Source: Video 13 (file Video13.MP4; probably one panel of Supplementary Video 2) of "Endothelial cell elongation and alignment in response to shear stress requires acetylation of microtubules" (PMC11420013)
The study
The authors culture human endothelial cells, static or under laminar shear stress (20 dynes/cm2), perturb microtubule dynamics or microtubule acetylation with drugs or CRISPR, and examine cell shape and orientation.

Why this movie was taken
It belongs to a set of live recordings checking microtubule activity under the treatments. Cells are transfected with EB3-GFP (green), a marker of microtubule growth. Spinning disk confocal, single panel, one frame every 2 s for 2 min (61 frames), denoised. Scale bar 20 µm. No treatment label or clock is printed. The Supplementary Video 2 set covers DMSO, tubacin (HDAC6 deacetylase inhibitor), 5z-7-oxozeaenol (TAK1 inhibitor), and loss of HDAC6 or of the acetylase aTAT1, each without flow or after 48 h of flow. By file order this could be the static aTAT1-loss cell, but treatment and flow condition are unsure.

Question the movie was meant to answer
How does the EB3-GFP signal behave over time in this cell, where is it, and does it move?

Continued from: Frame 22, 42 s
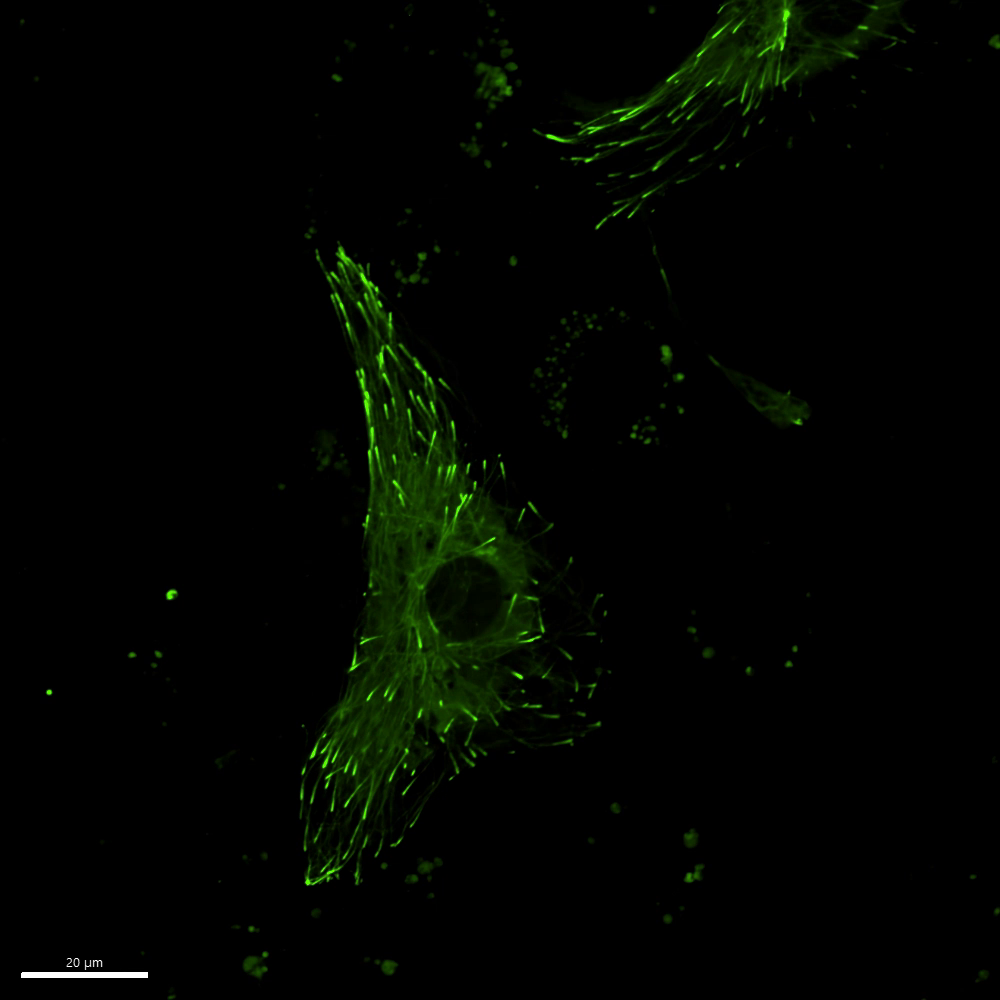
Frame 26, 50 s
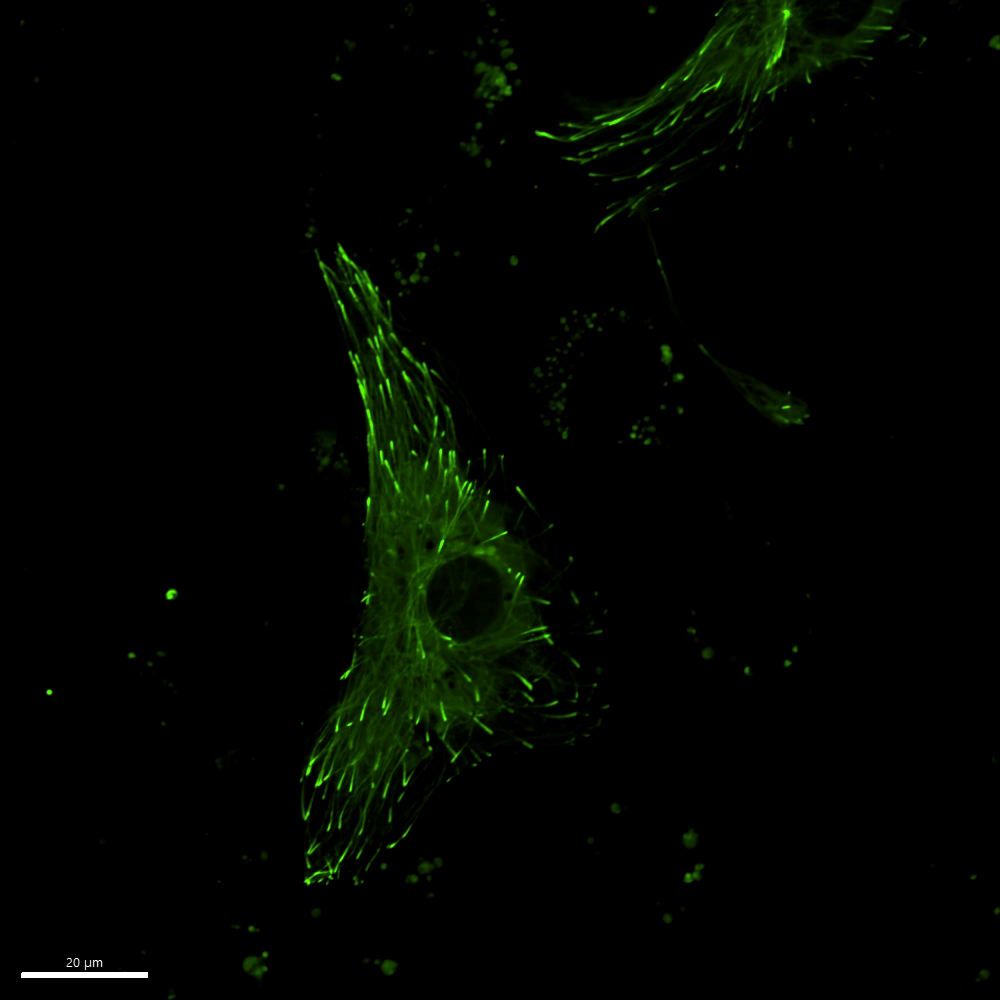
Microtubules keep growing at about the same overall pace, and ends that meet inside the cell need not stop. The end that slowed after leaving the upper nuclear rim stays EB3-positive and adds about 2 µm in 8 s (roughly 0.3 µm/s), so slowing did not commit it to cap loss. Beside the nucleus, the climbing end advances about 3 µm. The one growing down reaches the two comets emerging from below the nucleus, runs across their tips from about 46 s and carries on obliquely toward the broad margin, about 2.5 µm in all. Its EB3 and theirs persist, so the encounter triggered no lasting cap loss.

The sideways-growing end no longer shows EB3 at the long, straight border, whereas another end at the concave margin advances about 3 µm toward the upper taper. Contact with the edge therefore has no single outcome.

The comet at the patch's taper moves about 2 µm toward the strand, so either the stalled end resumed growing or a second one replaced it. The outlines hold.

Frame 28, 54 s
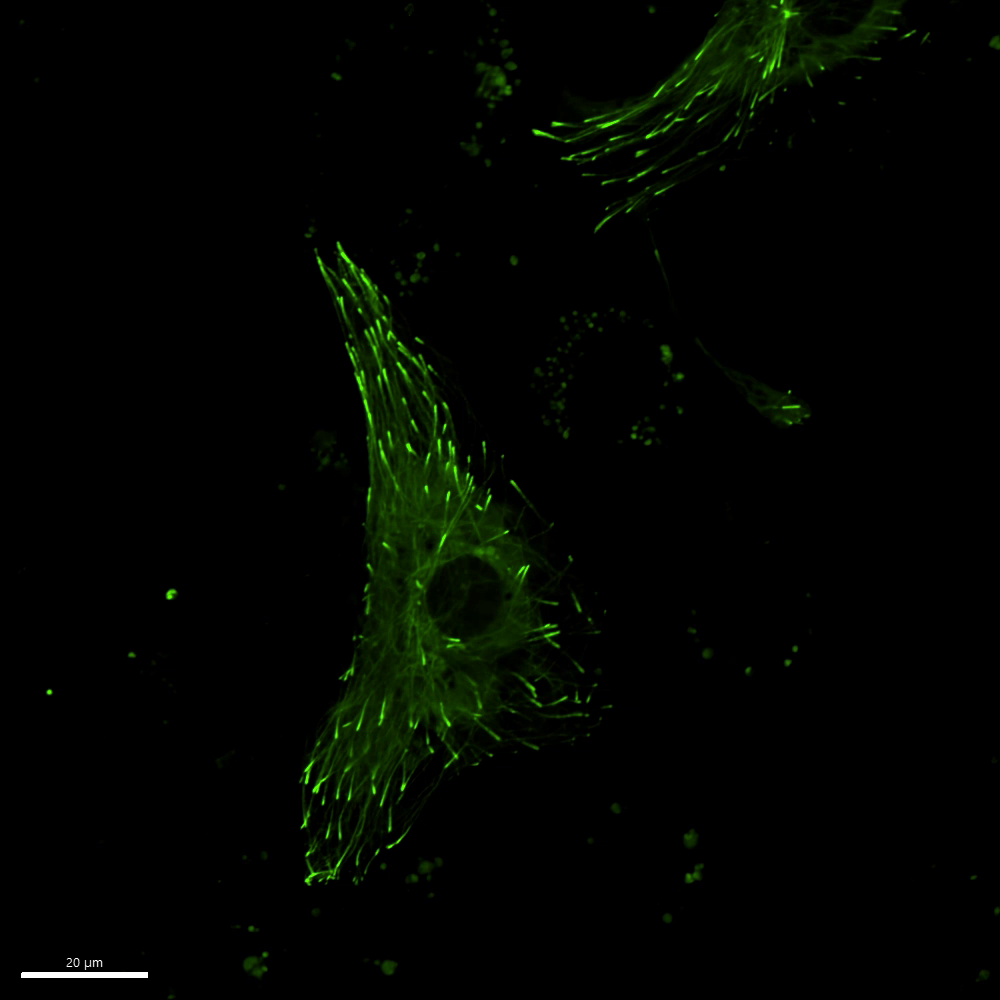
Microtubule growth continues at a similar pace, while individual ends start and stop inside the cell. The pair of comets below the nucleus advances side by side about 1.5 µm toward the broad margin (nearly 0.4 µm/s), and a long comet nearer that margin gains about 2 µm. In contrast, the comet that had left the upper nuclear rim barely advances, and its tail shortens. It has probably stalled and is losing its cap, well before any edge.

EB3 brightens at the lower nuclear rim, where one end may be the microtubule that had been growing down the nuclear edge since 20 s. At the fixed bright spot beside the nucleus, a short comet again appears, pointing toward the upper part of the bundle. This is probably new or resumed growth, though ends entering focus would look alike.

In the small patch, one comet brightens and lengthens toward the blunt end, while the taper's comet advances toward the strand. Growth in both directions supports minus ends lying within the patch. The strand's own end moves about 1.5 µm closer to the neighbour. The outlines hold.

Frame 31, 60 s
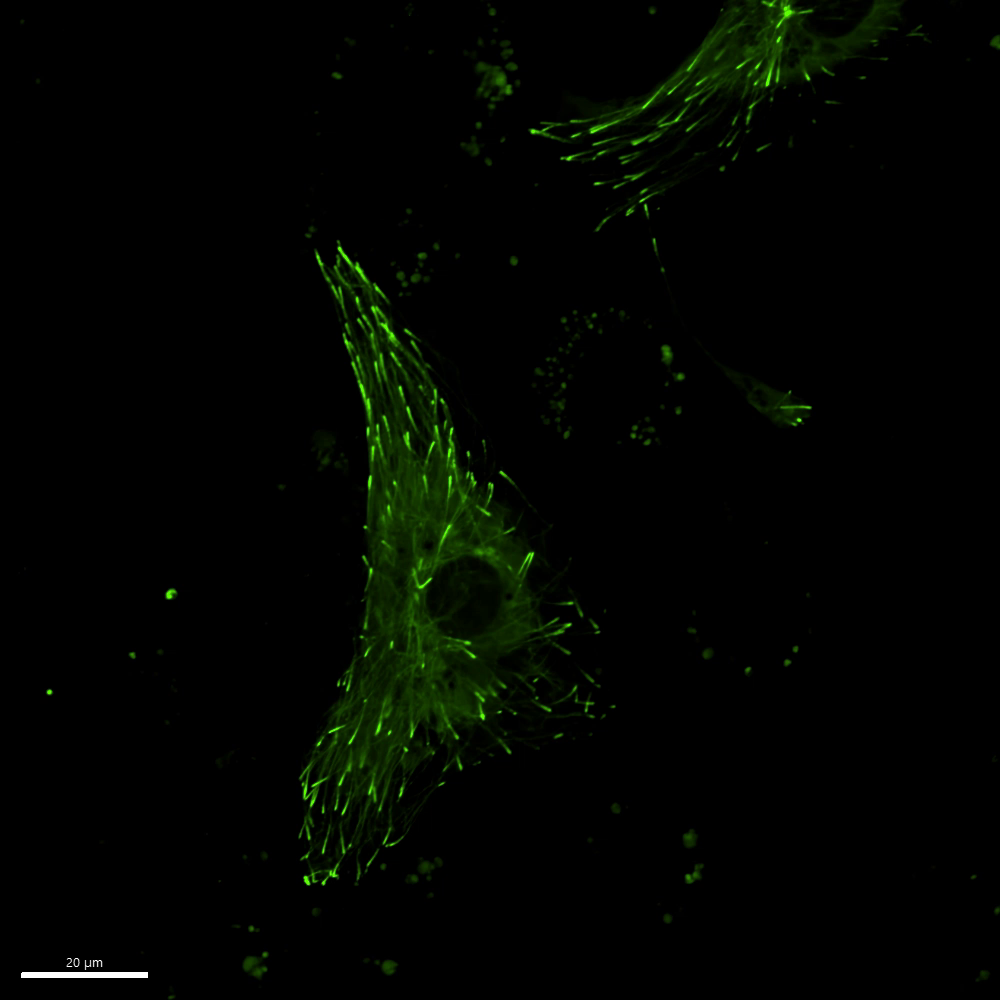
Microtubules keep growing at the same pace, and the fixed spot beside the nucleus becomes active again. On the bundle side of the nucleus it opens into a V whose vertex stays put while its arms lengthen, one by about 1.5 µm in 4 s. Two plus ends are probably growing away from a shared origin, perhaps the centrosome or Golgi, although two microtubules that merely cross there could look similar. The vertex lies where ends diverged in the first seconds, which favours an origin.

At the lower nuclear rim, two ends now advance about 2 and 2.5 µm toward the broad margin (0.3–0.4 µm/s), so growth there is real. The end that had left the upper rim dims almost in place, supporting the stall and cap loss inferred at 54 s. Along the concave margin, another end still adds over 2 µm toward the taper.

In the small patch, the bright comet reaches the blunt edge with its cap intact. From 54 s EB3 also brightens where the strand meets the neighbour, while the strand's own comet is still several micrometres away, so this is a separate end starting or coming into focus there. The outlines hold.

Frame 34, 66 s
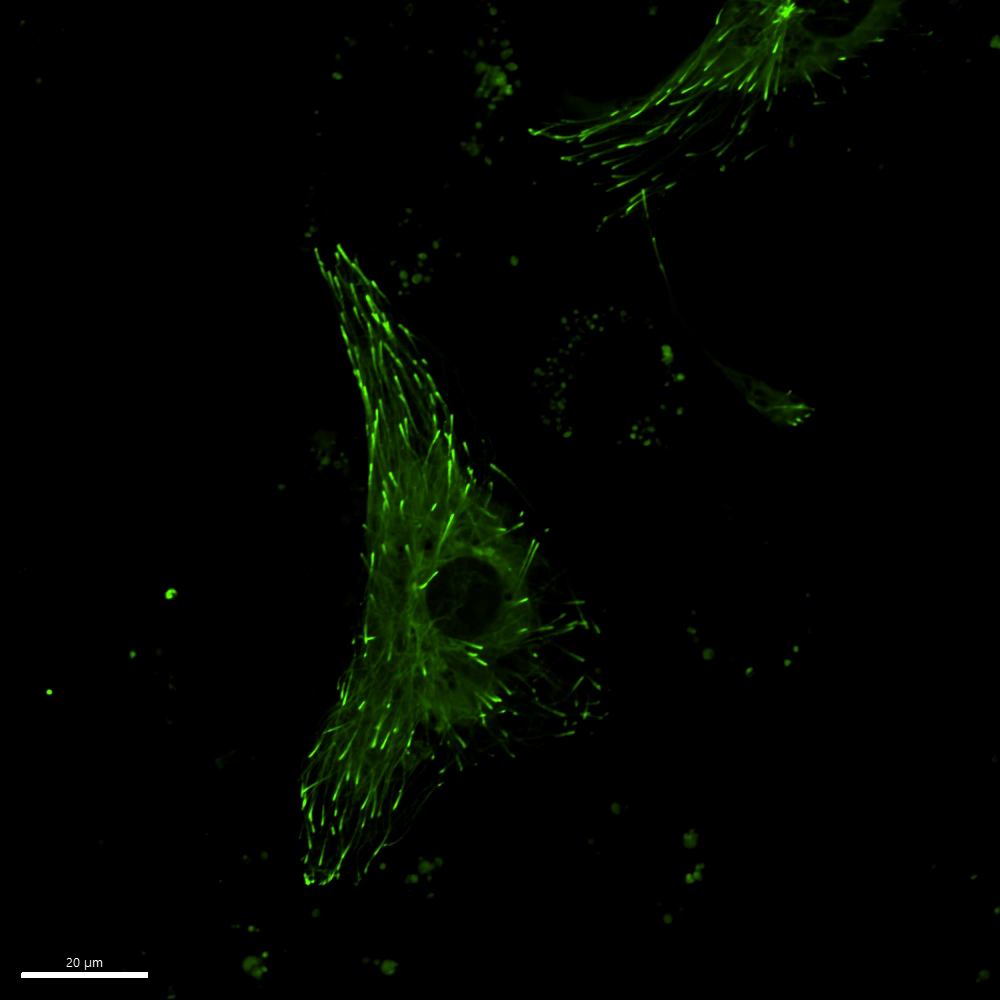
Microtubule growth keeps its overall pace, while ends that share a site part ways. At the V beside the nucleus, one arm loses EB3 within about 2 s. The other lengthens about 1.2 µm in 6 s (0.2 µm/s) across the nuclear edge, its trail still reaching the vertex. This fits a common origin but does not settle it, because two crossing microtubules could also look this way.

Elsewhere inside the cell, two ends leaving the lower nuclear rim advance side by side by about 2 µm, as does a pair nearing the upper broad margin. Such parallel runs probably follow shared older tracks. A new comet appears at 64 s at the nuclear side facing the broad margin, from fresh or resumed growth, or from entry into focus.

In the small patch, the bright comet at the blunt edge shrinks to dots, so cap loss followed arrival by several seconds. In the strand, the comet that had been growing toward the neighbour stalls about 4 µm short of its margin, still EB3-positive. The separate end at the strand's base grows about 2 µm into the neighbour, which favours the strand being part of that cell, though overlap remains possible. The outlines hold.

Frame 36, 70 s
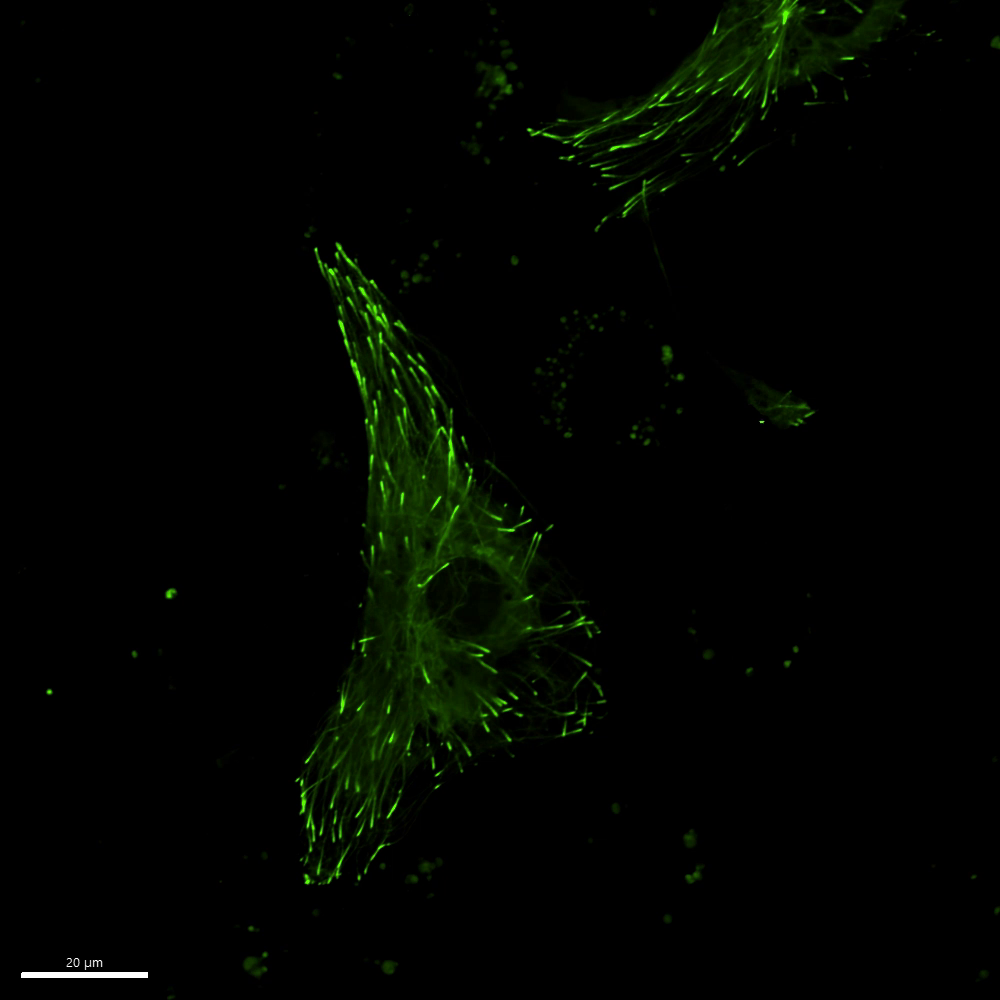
Microtubules keep growing, and the surviving arm of the V shows that a plus end can speed up as well as slow. After extending at about 0.2 µm/s, it now adds about 2 µm in 4 s (over 0.5 µm/s) along a straight line across the nuclear edge. Behind it, a second EB3-bright segment reaches from the vertex along the same line. A second end has probably set out on the first one's track, which is easier to explain by a shared origin than by two crossing microtubules.

The pair leaving the lower nuclear rim advances about 1.5–2 µm, and ends near the upper broad margin gain 1–1.5 µm. At the lower corner of the broad margin, EB3 brightens at many ends, suggesting new arrivals or resumed growth. However, granules in untransfected cells dim at the same time, so a focus shift toward the thin margin probably accounts for much of it. The same shift could explain the fading strand, so I would not infer cap loss there. The outlines hold.

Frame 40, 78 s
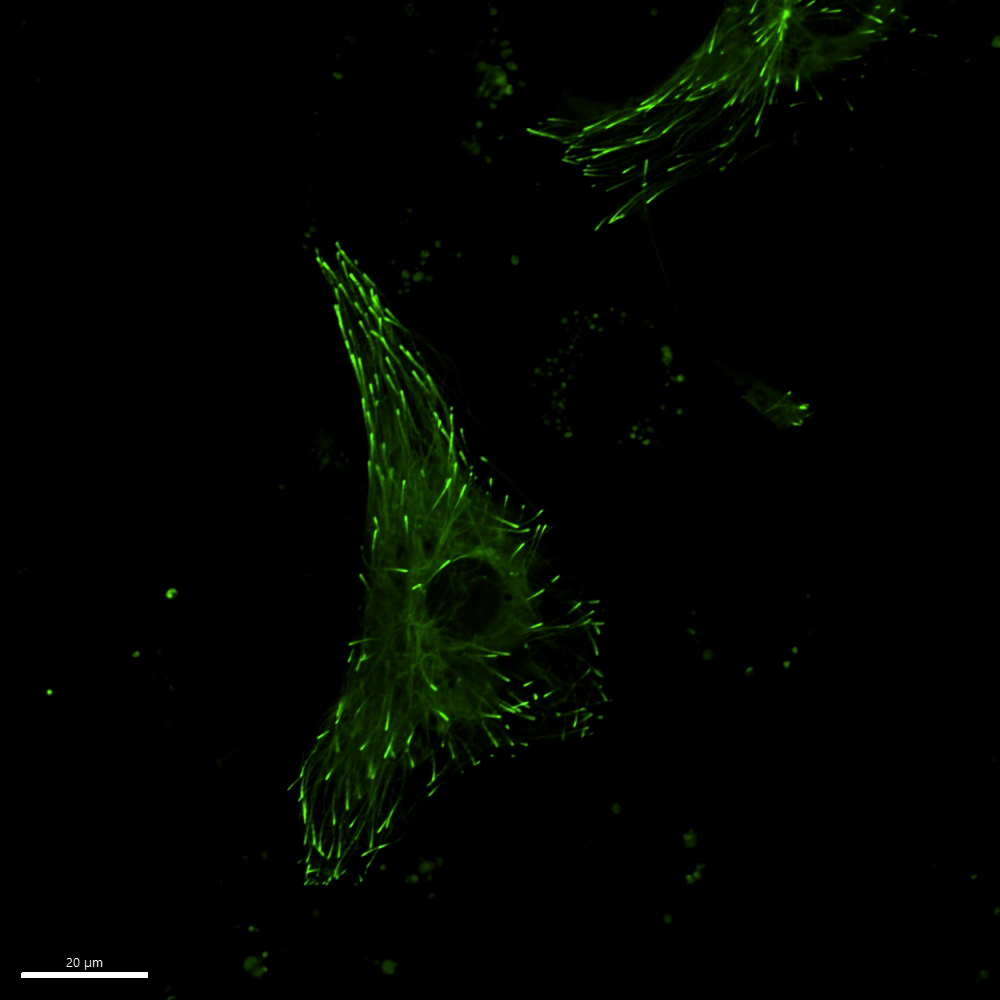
Microtubules keep polymerizing at about the same pace, and the fixed vertex beside the nucleus becomes a stronger candidate growth site. The arm that sped up at 70 s bends along the upper nuclear rim and loses most of its EB3. The second end behind it stays bright and advances about 3.5 µm in 8 s (0.45 µm/s) on the same track. Meanwhile a short, separate EB3 signal persists at the vertex, probably a third end starting there, although rescue or a crossing microtubule remains possible.

Persistent growth continues elsewhere. An end from the lower nuclear rim and a pair climbing toward the concave upper margin each advance about 3 µm in 8 s (0.4 µm/s). Another end grows inward from near the straight border toward the nucleus, so some plus ends point away from the edge.

At the broad margin's lower corner, many comets shorten to dots, consistent with caps being lost after arrival. By contrast, the EB3-rich end from the strand's base penetrates about 3 µm further into the neighbour, favouring continuity between them, though overlap is not excluded. The overall outlines hold.

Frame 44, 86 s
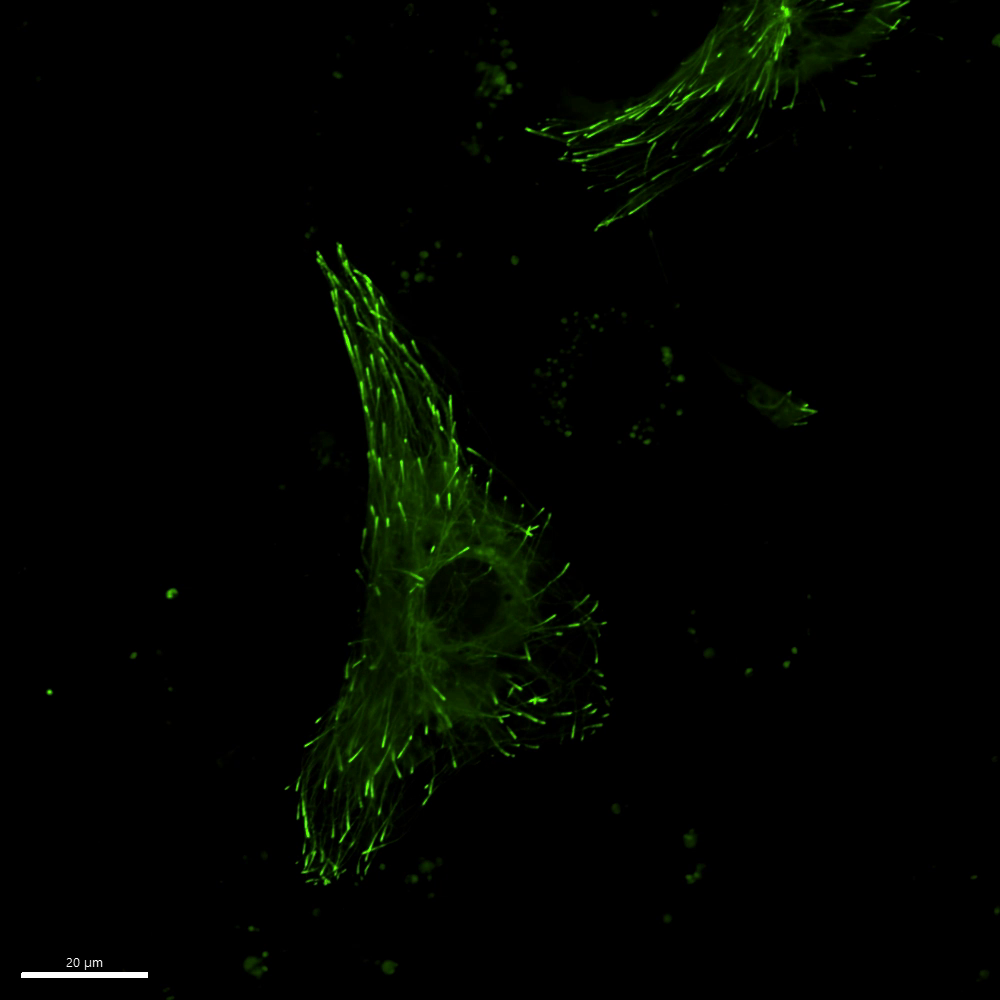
Microtubules keep growing at the same overall pace, and the second end from the vertex passes the upper nuclear rim. It advances about 3.5 µm in 8 s (0.45 µm/s) with a bright cap and, unlike the first end, leaves the rim instead of following its curve. Two microtubules on one starting track can therefore end differently.

The EB3 spot at the vertex stays put without clearly extending. The end growing inward from the straight border advances nearly 3 µm and passes just above it, about 1.5 µm away, so at least one microtubule here only crosses the area. That leaves a shared origin for the others possible but adds a crossing one to the scene.

Near the upper broad margin, two ends meet at an angle and form an X while both keep EB3, so encounters need not stop growth. Below the nucleus, the leading end from the lower rim dims while still advancing about 2 µm, and a shorter one behind it nearly stops, probably with weakened caps.

At the small patch's blunt end, EB3 extends about 1 µm, suggesting slight protrusion or growth into existing thin margin. The other outlines hold.

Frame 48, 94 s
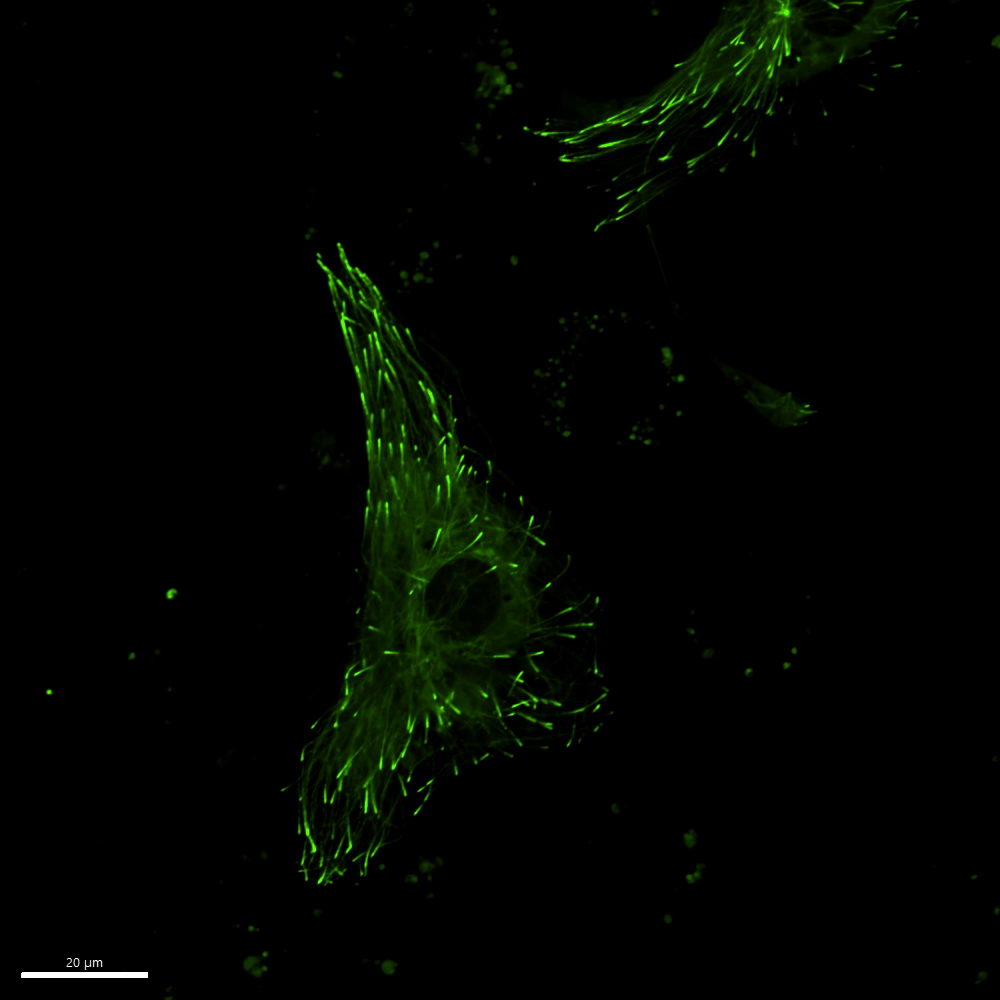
Microtubules keep growing at the same overall pace, and ends that meet pass through one another. At the X near the upper broad margin, the two EB3 caps move apart, one up toward the edge and the other obliquely down, so crossing stopped neither.

The second end from the upper nuclear rim advances another 3 µm in 8 s (nearly 0.4 µm/s), going straight toward the upper margin, so the nucleus does not hold it to its curve. At the vertex it came from, EB3 fades to small remnants by 94 s, giving no sign of sustained nucleation there. Instead, comets appear by about 90 s below the nucleus and on its bundle side. Several ends then brighten below it, probably through new growth or rescue, though entry into focus is possible.

In the small patch, comets at the blunt edge begin to dim, but the slight extension noted at 86 s is still there, which leaves both brief protrusion and end growth possible. The strand reappears faintly, supporting a focus effect in its earlier fading. The other outlines hold.

